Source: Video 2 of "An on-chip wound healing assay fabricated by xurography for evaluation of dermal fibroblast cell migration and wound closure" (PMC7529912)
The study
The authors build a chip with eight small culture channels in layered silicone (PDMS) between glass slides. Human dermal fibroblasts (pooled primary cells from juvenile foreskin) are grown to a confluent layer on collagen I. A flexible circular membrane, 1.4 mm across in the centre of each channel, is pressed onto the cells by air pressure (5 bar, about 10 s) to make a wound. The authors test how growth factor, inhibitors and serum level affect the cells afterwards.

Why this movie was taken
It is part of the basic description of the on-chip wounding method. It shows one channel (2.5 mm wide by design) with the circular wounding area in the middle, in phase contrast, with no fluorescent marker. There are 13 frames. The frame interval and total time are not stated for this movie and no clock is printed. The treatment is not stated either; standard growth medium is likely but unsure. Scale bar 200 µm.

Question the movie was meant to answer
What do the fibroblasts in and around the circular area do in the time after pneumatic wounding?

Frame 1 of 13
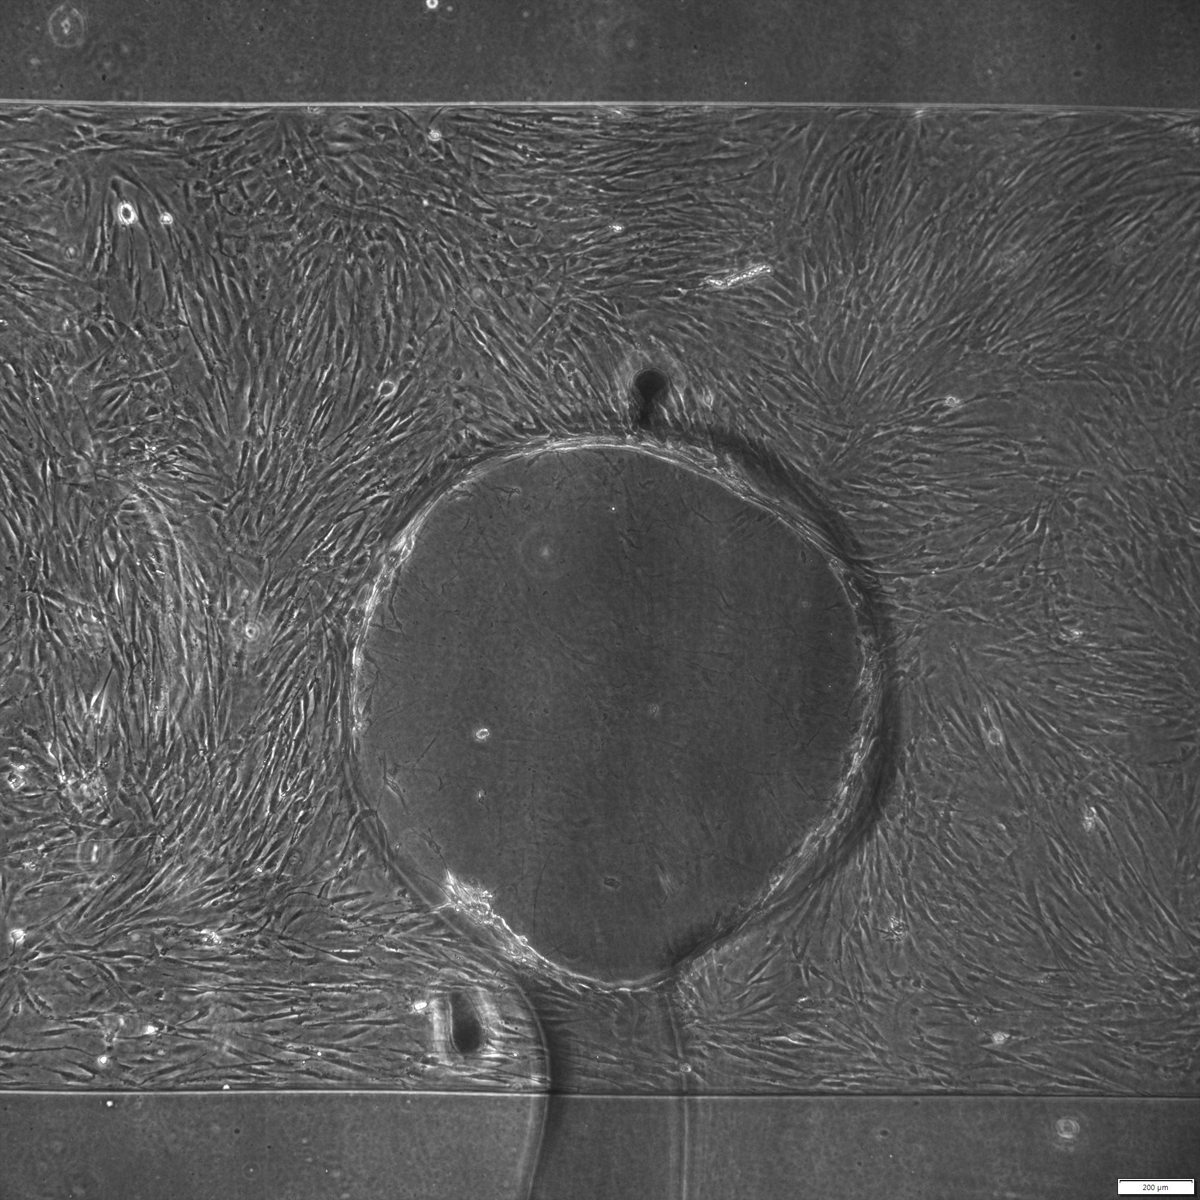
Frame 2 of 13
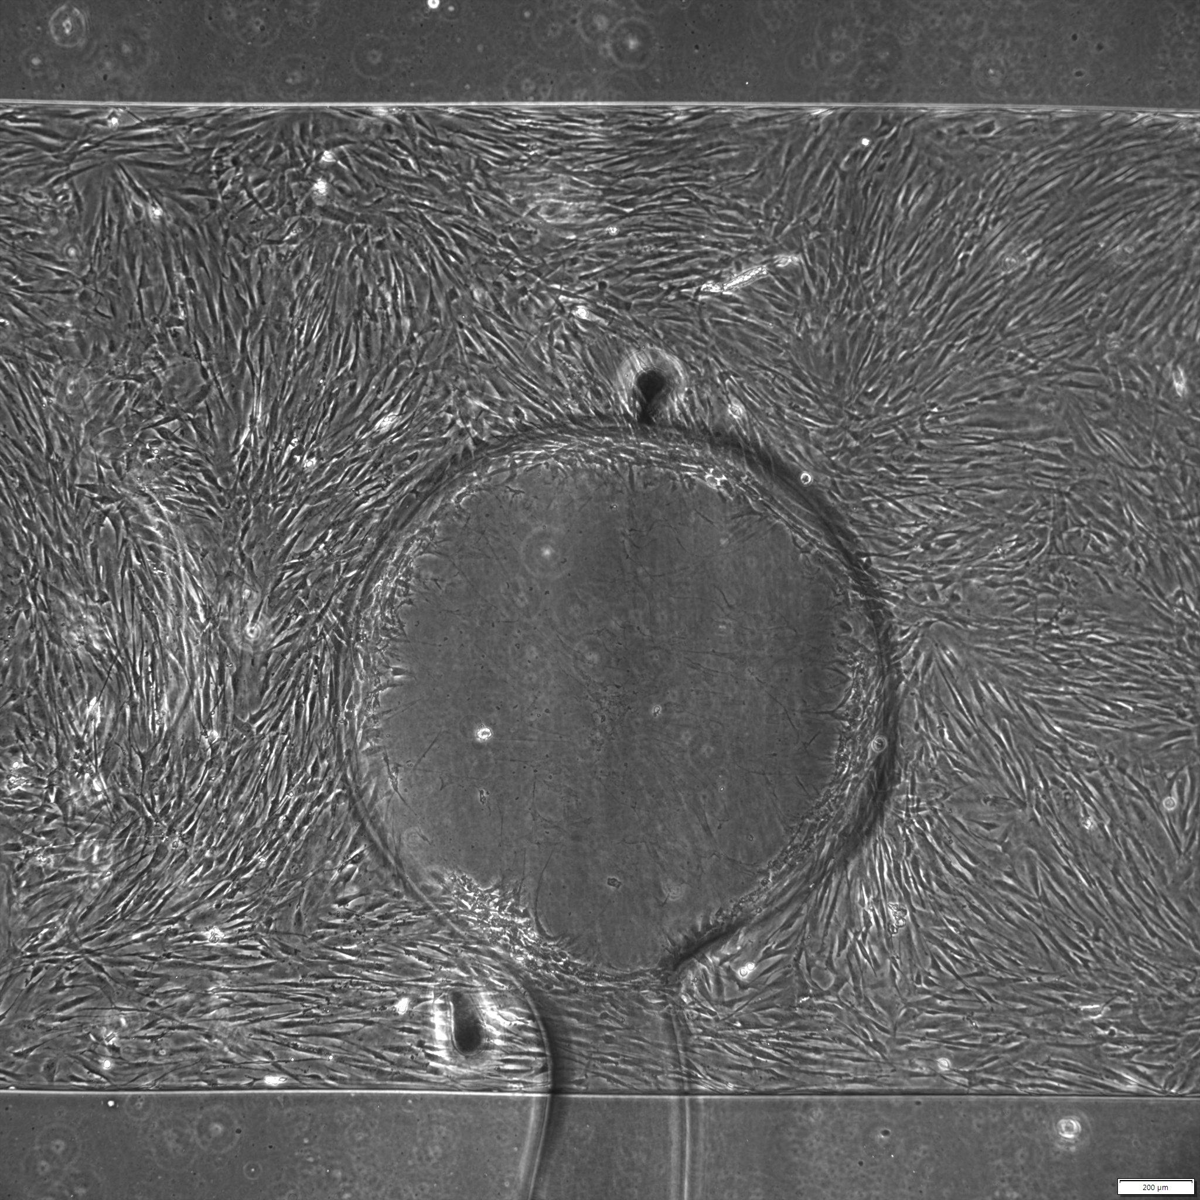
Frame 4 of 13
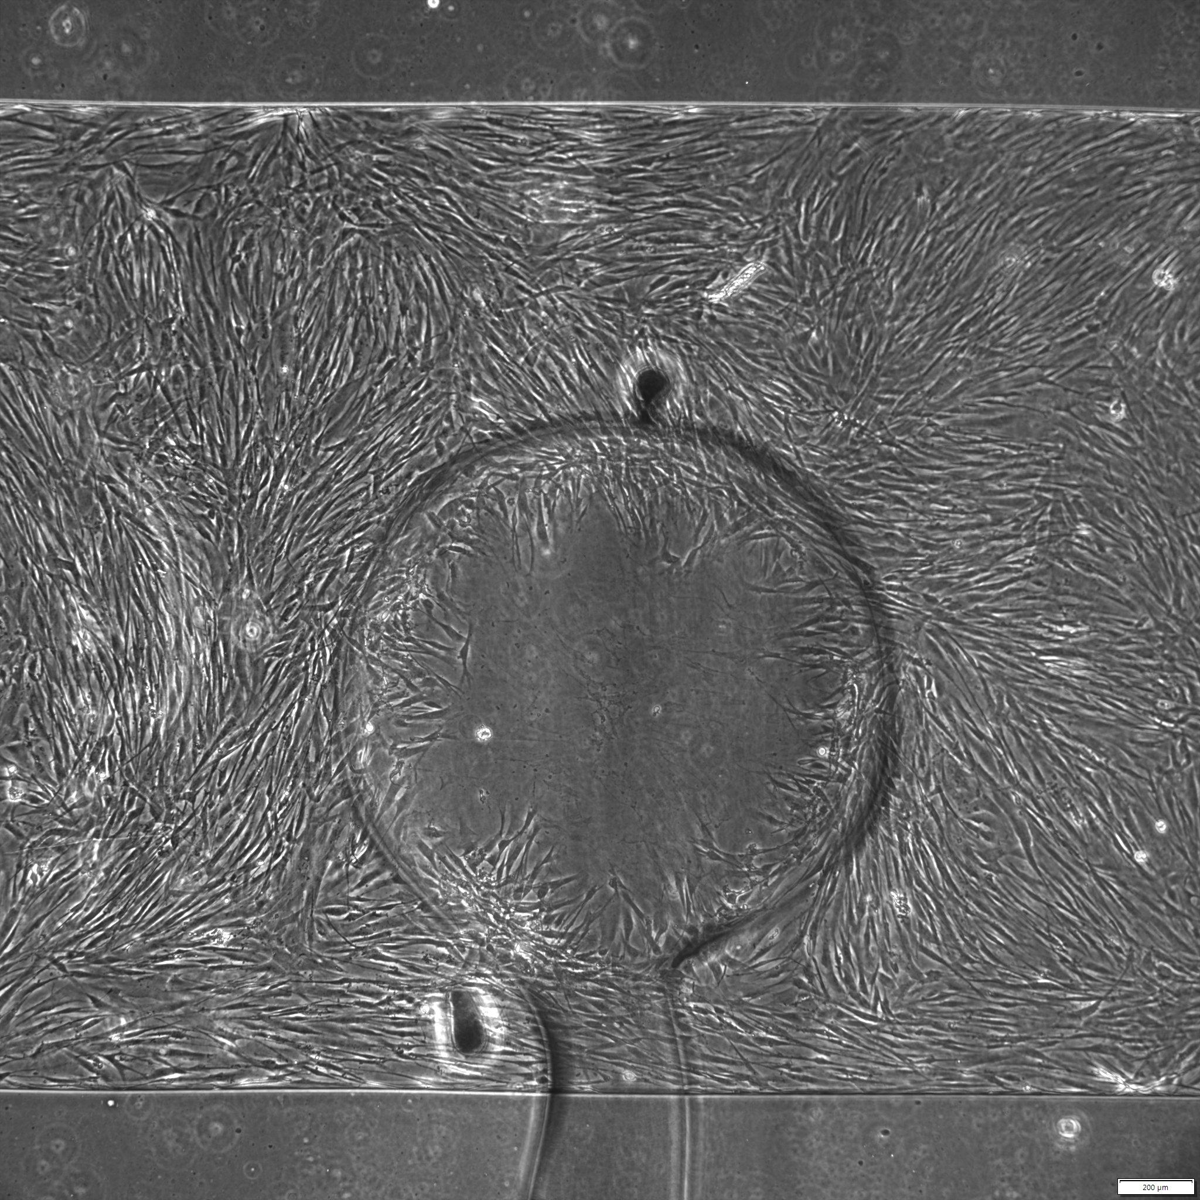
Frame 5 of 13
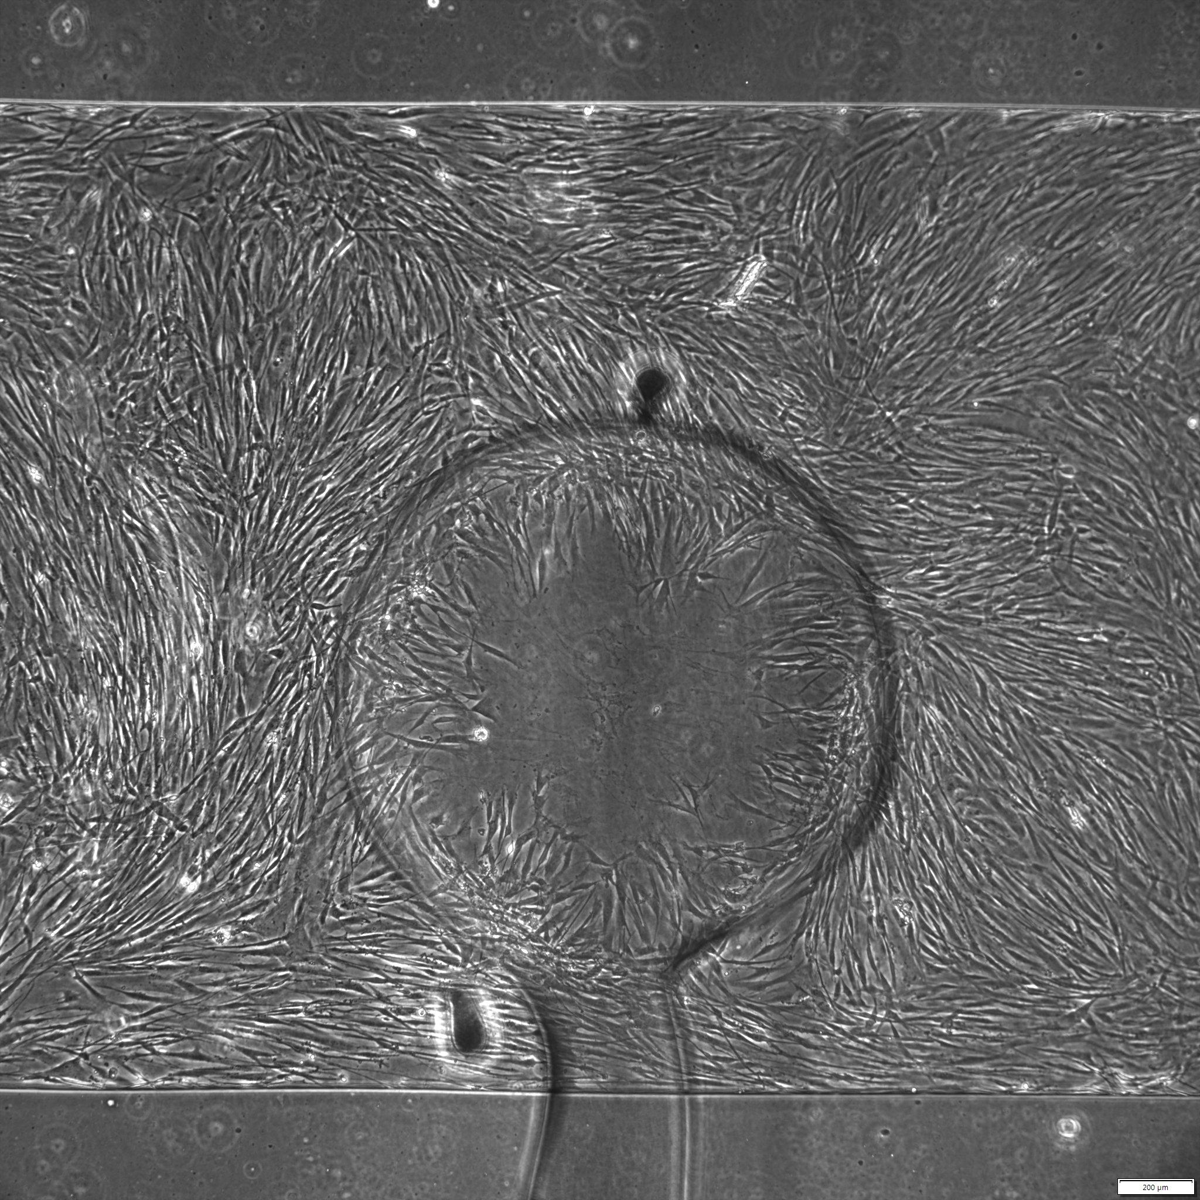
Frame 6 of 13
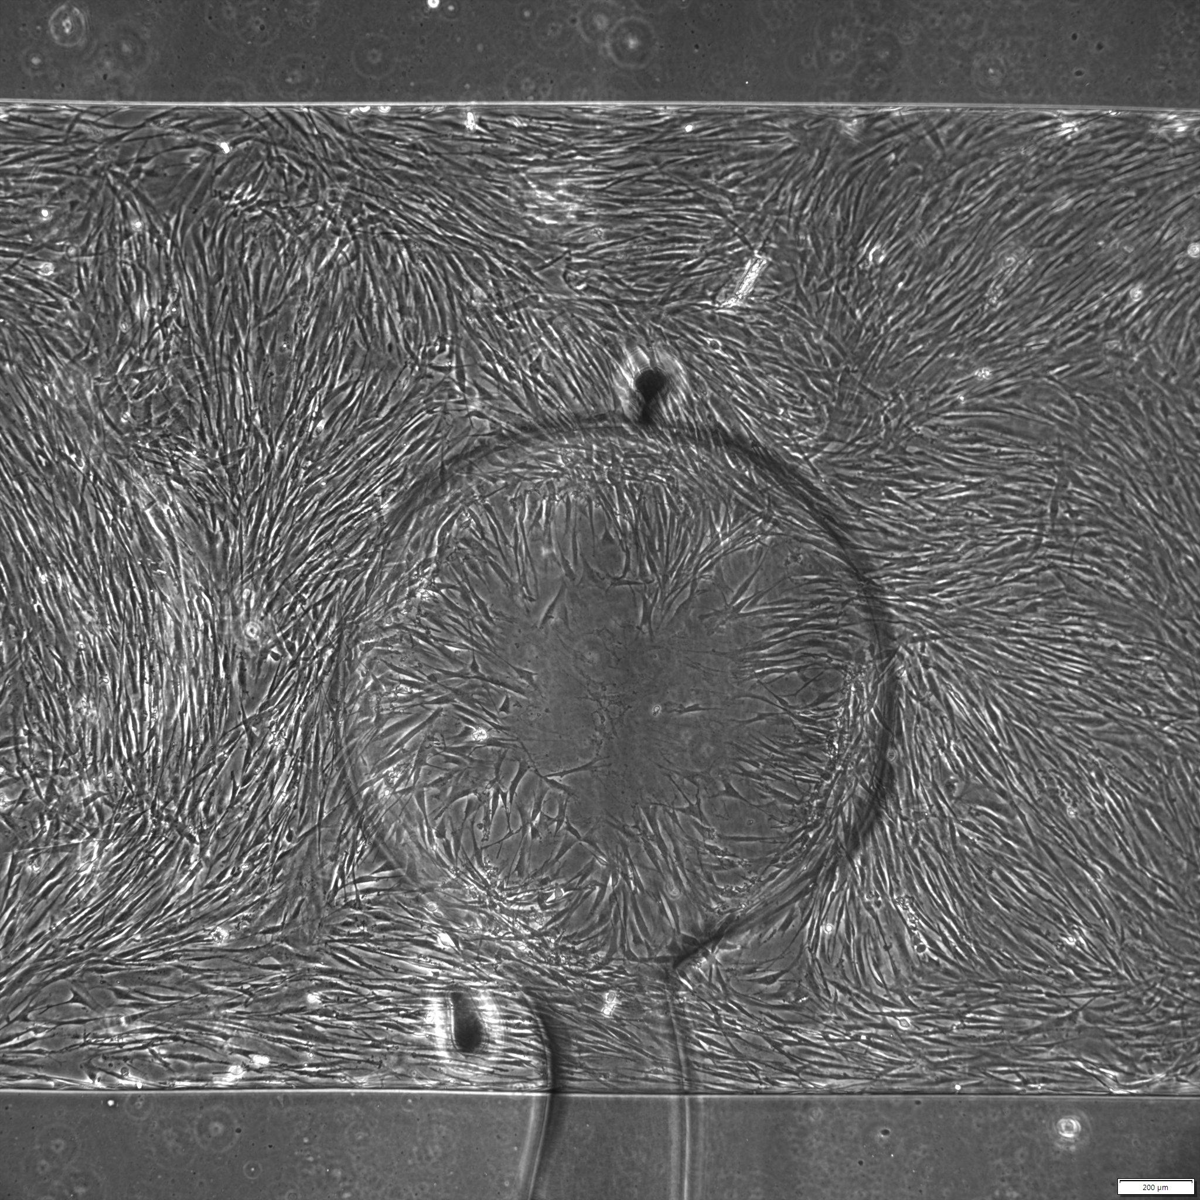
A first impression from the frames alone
The healed aster and the two outer triangles may form one linked set of alignment defects. Frames show: the refilled disc keeps a radial pattern around one meeting point, and two sparse triangles where three differently aligned domains meet lie just outside the lower rim from frame 1 onward. Cells along the lower wall run parallel to it, while many cells above and to the right of the wound already point at the disc in frame 1. Known: in nematic cell layers an aster carries +1 charge and a three-fold junction usually -1/2, so two such junctions could balance one aster. Inference: the director around the disc may already have wound by about +1 before any cell entered, perhaps set by the membrane boundary or the wall-aligned strip. The aster would then be partly imposed from outside and could not relax locally, not only locked by crowding as the notes propose. The left flank, where cells run along the rim, is the main difficulty: extra defects would have to lie near that rim.

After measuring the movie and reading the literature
Healed wound's radial pattern ignores cells outside
In one movie of skin fibroblasts refilling a round wound, the new cells pointed at the centre even where the cells just outside lay along the rim, so the stable three-way junctions beside the wound are real but were not shown to dictate the pattern inside.

What cannot be tested comes first: there is one wound, no cell was tracked, no frame precedes wounding in this channel, and the only other movie has no cells. Causes below are inferred.

Fibroblasts pack side by side, and points where their directions cannot be reconciled carry a charge. The first reader proposed that two sparse triangles outside the lower rim balance the radial array in the healed wound, and that the sheet outside had already wound by about +1 before cells entered.

The triangles are -1/2 defects. Both read so in all 24 settings in frame 1, and in 100% and 85% in the last three frames, although the lower-left one drops to 47% in frames 8-10. The healed core carries +1 in 351 of 360 settings over frames 6-13, as two +1/2 defects in 7 of 8 of those frames. A further -1/2 and a +1/2 persist outside, so the set is larger than two triangles and one aster.

Two parts fail. In frame 1 cells near the rim do not generally point at the disc: 4 of 27 sampled points on the right and 7 of 27 above are near radial, though 5 of 9 are on the right farther out. And loops outside the rim give the value expected from +1 in only 4 of 45 settings in frame 1, rising to all 45 in frame 13, with dips in frames 8-9. Rim shadow makes the early loops poor, so this is lack of support, not disproof. A wider loop can be made to close at +1, but only by leaving out smaller defects.

The inside is not a continuation of the outside. Where cells outside lie along the rim, cells inside point inward at 13 of 16 azimuths in frame 4, 20 of 20 in frame 8 and 18 of 18 in frame 13. Against this, the advancing front is only moderately radial (22 of 36 azimuths in frames 4-6), and in frames 5-6 it is less radial beside tangential cells, so a weak outside influence remains possible. Inward crawling is the simplest cause, but radial fibroblasts in discs can arise without directed migration.

The paper's seven figures were all viewed. Fig. 1D appears to show this channel healed, without comment on alignment; passages read do not discuss orientation. Fibroblasts round a +1 imposed by ridges are known. What is left is one descriptive case of a known kind.

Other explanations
1. Outside winding imposed the aster (first reader), about 7%. For: lower-left and lower-right -1/2 exist from frame 1, the outside director is stable (similarity to frame 1 is 0.89 near the rim at frame 13), and a wider loop (r=345-365 px) reads -1/2 in 76% of frame-1 settings, so removing three -1/2 defects would leave +1. Against: that sum leaves out smaller defects detected near the rim in frame 1 and the upper-left defect at r about 344 px sits on the loop's edge, so it is weak; the direct loops fail (4 of 45 at the predicted value in frame 1); inside is radial at 18 of 18 azimuths where outside is tangential. The frame-1 loops are blurred by rim shadow and debris, so they fail to support it rather than disprove it.
2. Rim or actuator geometry, or the wall strip, set the outer triangles: undecided, about 35%, compatible with the best explanation. Both lie where the wall strip meets the curved rim. A different channel before wounding shows no obvious pattern round its rim; no measurement was possible there.
3. Outer defects are ordinary random defects of a fibroblast sheet: about 40%. 66 of 204 overlapping r=140 px loops away from the wound carry charge (smaller loops, three frames, not independent).
4. Optical artefact: rejected for the triangles, which are visible cells; accepted as the limit on loops along the rim.

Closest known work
Nearest opened: PMC10372565 (passages): 3T6 fibroblasts on ridges that impose +1 and -1 defects. Same: fibroblasts arranged round a +1. Different: imposed by substrate, no wound. 
PMC8478414 (passages): rat fibroblasts on adhesive discs become radial at the boundary, shown by tracking not to be caused by migration toward or away from the centre. Same: radial fibroblasts in a disc. Different: confined, no sheet outside. 
PMC9637202 (abstract and references passage): negative defects gather at walls of an active nematic. Same: negative charge at a boundary. Different: no cells or wound in the passages read. 
PMC8767198 (abstract only): predicts defect positions of spindle cells from geometry. 
PMC8220479 could not be opened; Duclos et al. 2017 seen only in reference lists. 
Left as new: one descriptive case in which a refilled fibroblast wound holds a +1 core mismatched with a persistent sheet outside. Seven searches found no such map, a limited search.

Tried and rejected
Circles just outside the rim in frame 1: inconsistent (-1 to +0.5), not +1. Bookkeeping from the wider loop: gives +1 only when smaller near-rim defects are left out, so downgraded. Wall-to-wall rectangles: mostly -1/2 but mixed in several frames; the rectangle below y=345 px changes from -1/2 in frame 1 to 0 in frame 13, so fixed total charge was not shown. Apparent defects on bare substrate in frames 1-4 are noise. Loops at r=200-240 px vary widely even in late frames because defects sit there. A check gave no output and was split into checks. The front detector cannot follow the front inside r=40 px, so front values after frame 7 are not used as evidence of motion.

